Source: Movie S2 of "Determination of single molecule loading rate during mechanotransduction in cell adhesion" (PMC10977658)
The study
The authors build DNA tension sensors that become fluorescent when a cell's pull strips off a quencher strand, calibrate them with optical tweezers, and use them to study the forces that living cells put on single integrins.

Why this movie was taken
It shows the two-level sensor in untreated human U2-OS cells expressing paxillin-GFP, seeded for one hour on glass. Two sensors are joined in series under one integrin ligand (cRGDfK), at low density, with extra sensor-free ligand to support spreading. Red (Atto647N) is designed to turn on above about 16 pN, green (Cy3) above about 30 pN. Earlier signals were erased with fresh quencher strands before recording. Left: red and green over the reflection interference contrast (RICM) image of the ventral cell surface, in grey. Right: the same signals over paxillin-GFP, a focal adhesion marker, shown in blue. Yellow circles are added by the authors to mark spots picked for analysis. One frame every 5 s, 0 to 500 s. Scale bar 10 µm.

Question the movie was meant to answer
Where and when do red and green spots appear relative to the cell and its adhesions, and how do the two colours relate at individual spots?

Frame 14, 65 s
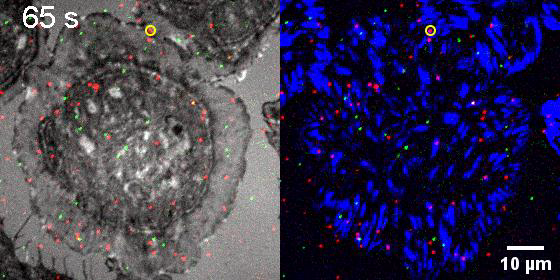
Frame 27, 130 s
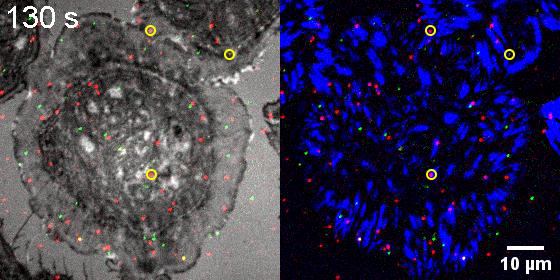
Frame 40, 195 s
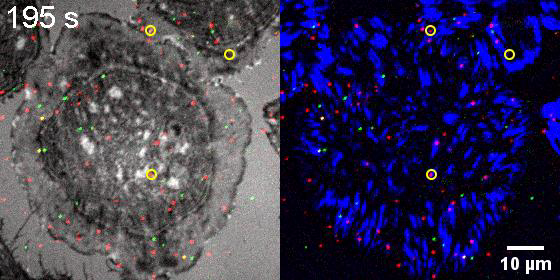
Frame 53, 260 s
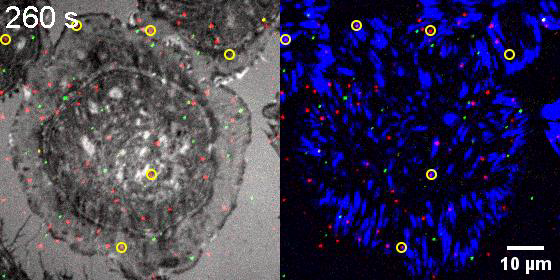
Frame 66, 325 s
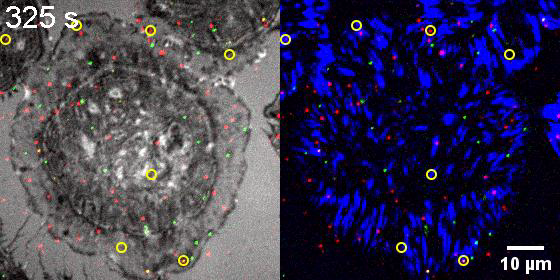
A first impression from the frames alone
Second-threshold openings bunch on one flank within about 25 s. Two sensors about 9 µm apart had shown Atto647N alone for at least 175 s, then gained Cy3 at 175 and 190 s. Around 185-200 s a lone Cy3 companion lit beside the second sensor, a third spot nearby showed both signals, and a lone Cy3 spot in the same region brightened. Independent loading by actin flow would not predict two long-stalled sensors opening together. A regional pulse of actomyosin contraction could raise load on many integrins at once while paxillin barely changes. The per-sensor rates in the notes would miss such a pulse. The count is small, and lone Cy3 spots are unreliable, so chance or a local illumination or focus change is possible.

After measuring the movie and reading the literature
Neighbouring force-sensor openings look like chance bunching
Three two-colour force sensors on one side of one cell showed their high-force signal within 25 seconds, but a bunch of three is about what chance gives in this movie, and the data are too few to exclude a small local pull.

The sensors turn red above about 16 pN and green above about 30 pN. The first reader saw green signals gather on the left flank of one U2-OS cell and proposed a local contraction loading many integrins at once.

What cannot be tested comes first: no myosin or actin channel, repeat cell or inhibitor movie exists here, so cause is open. The clustering test was run and did not favour a pulse, but it finds three-event pulses in only 5-18% of trials, four in 60%, five in 97-100%.

The events are real. Spot A gains Cy3 at 175 s and spot B, 8.7 µm away, at 190-195 s; spot C turns red at 185 s and green at 200 s. They are less alike than described. C has an ordinary delay. A and B were already red when recording began, so nobody saw them reach 16 pN and stall; they may be leftover unquenched dye or earlier openings (inference). B's green lies 0.64 px from its earlier red, so two overlapping sensors are possible; A's offset is 0.29 px. The lone green spots flicker, and one relights after 165 s.

Among 27 distinct dual-colour events, a flank-shaped window holds 3 against 2.23 expected, p=0.24. Dual-colour tests over the field and within the central cell are null. Against this, the flank, chosen after the fact, has too many green onsets of any kind (p=0.03-0.04), and one of six all-onset settings in the central cell gives p=0.048. With many settings tried, a few such values are expected.

No other sign of a pulse appears: only 1 of 9 flank red-only onsets falls at 180-215 s, and that one is C; paxillin and RICM drift slowly. Persistent green spots are steady, excluding a lamp change. Bare glass has 8 lone green onsets but 0 of 20 dual events, and its rate is 2.6 times lower than elsewhere, so lone green is partly background and partly cell-linked. In Movie S3 the attached-cell region is mostly null, with one of six settings below 0.05 in each set.

The paper pools delays and does not map them in absolute time. It does show submicron force clusters and uneven activity along one adhesion, a smaller scale. Local Rho/myosin pulses are known in stimulated U2OS cells. I conclude chance bunching, about 80%, for this one cell; a very small pulse remains possible.

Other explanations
1. Regional contraction or loading pulse (about 10%). For: A and B gain Cy3 15-20 s apart, C opens in the same period, mild post hoc excess; fig. S5 shows dp46 events along one fibroblast adhesion pausing at about 10-12 min and resuming, so episodic loading is plausible. Against: dual tests null, no burst of red, no paxillin or RICM step. Mechanism untested.
2. Cy3 blinking or non-force signal, for the lone spots (about 60%). For: 41% of green onsets recur at previously lit places, median lifetime 5 frames, (42,77) relights, lone onsets occur on bare glass. Against: the rate outside glass is 2.6 times that on glass, so many are cell-linked; B's Cy3 lasts over 300 s.
3. Two overlapping sensors at A or B (about 25% each). For: 4.8 of 12 expected by shifts; B's green lies 0.64 px from its earlier red. Against: A's offset is 0.29 px, and B's is within about a camera-scale blur.
4. Illumination or focus change (<3%): persistent green steady within 2%.
5. Shared load in a submicron cluster for B and its companion 1.3 µm away (about 5%): larger than the submicron clusters reported.
Rivals 2 and 3 concern single spots and can hold together with chance bunching.

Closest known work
Nearest: PMC10977658 (source, opened): same movie; short-lived submicron force clusters within one fibroblast adhesion (Fig. 3, S5). Left as new would be coordination across about 9 µm, and that is what the data do not support, so nothing new remains.
PMC11345772 (opened, passages): two-step probe, 4.7 to 47 pN, 138 traces, median 1.1 pN/s; no neighbour synchrony test in the passages I saw.
PMC8097079 (opened, passages): non-random 20-30 nm spacing and 228 nm clusters of open sensors; static, nanometre scale.
PMC7710677 (opened, passages): Rho/myosin pulses in U2OS cells, stimulated by raised GEF-H1; no integrin tension in the passages seen.
PMC11950791 (opened, passages): loading-rate review; cites Plotnikov 2012 on force fluctuations in adhesions, not opened.
PMC13646499, PMC5109487: search hits only.

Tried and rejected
A first detector (375 hits) was contaminated by the drawn circles, so circles were masked and a dark pre-period and 3-frame persistence required. Knox on all onsets has poor power (0% for 5 injected, 58% for 8), so that null says little. Regional median green is clipped to zero by the display and useless. In the first report I relied on red-green agreement measured during green; the before-green offsets are weaker, so I withdrew that as an argument against overlap. The outside-glass region includes neighbouring cells. Many settings were tried, uncorrected; two or three p values near 0.04 are expected. The dual threshold (red >= 90 grey levels) is arbitrary. All on compressed, display-scaled frames. The source text was read early, before the final tests.

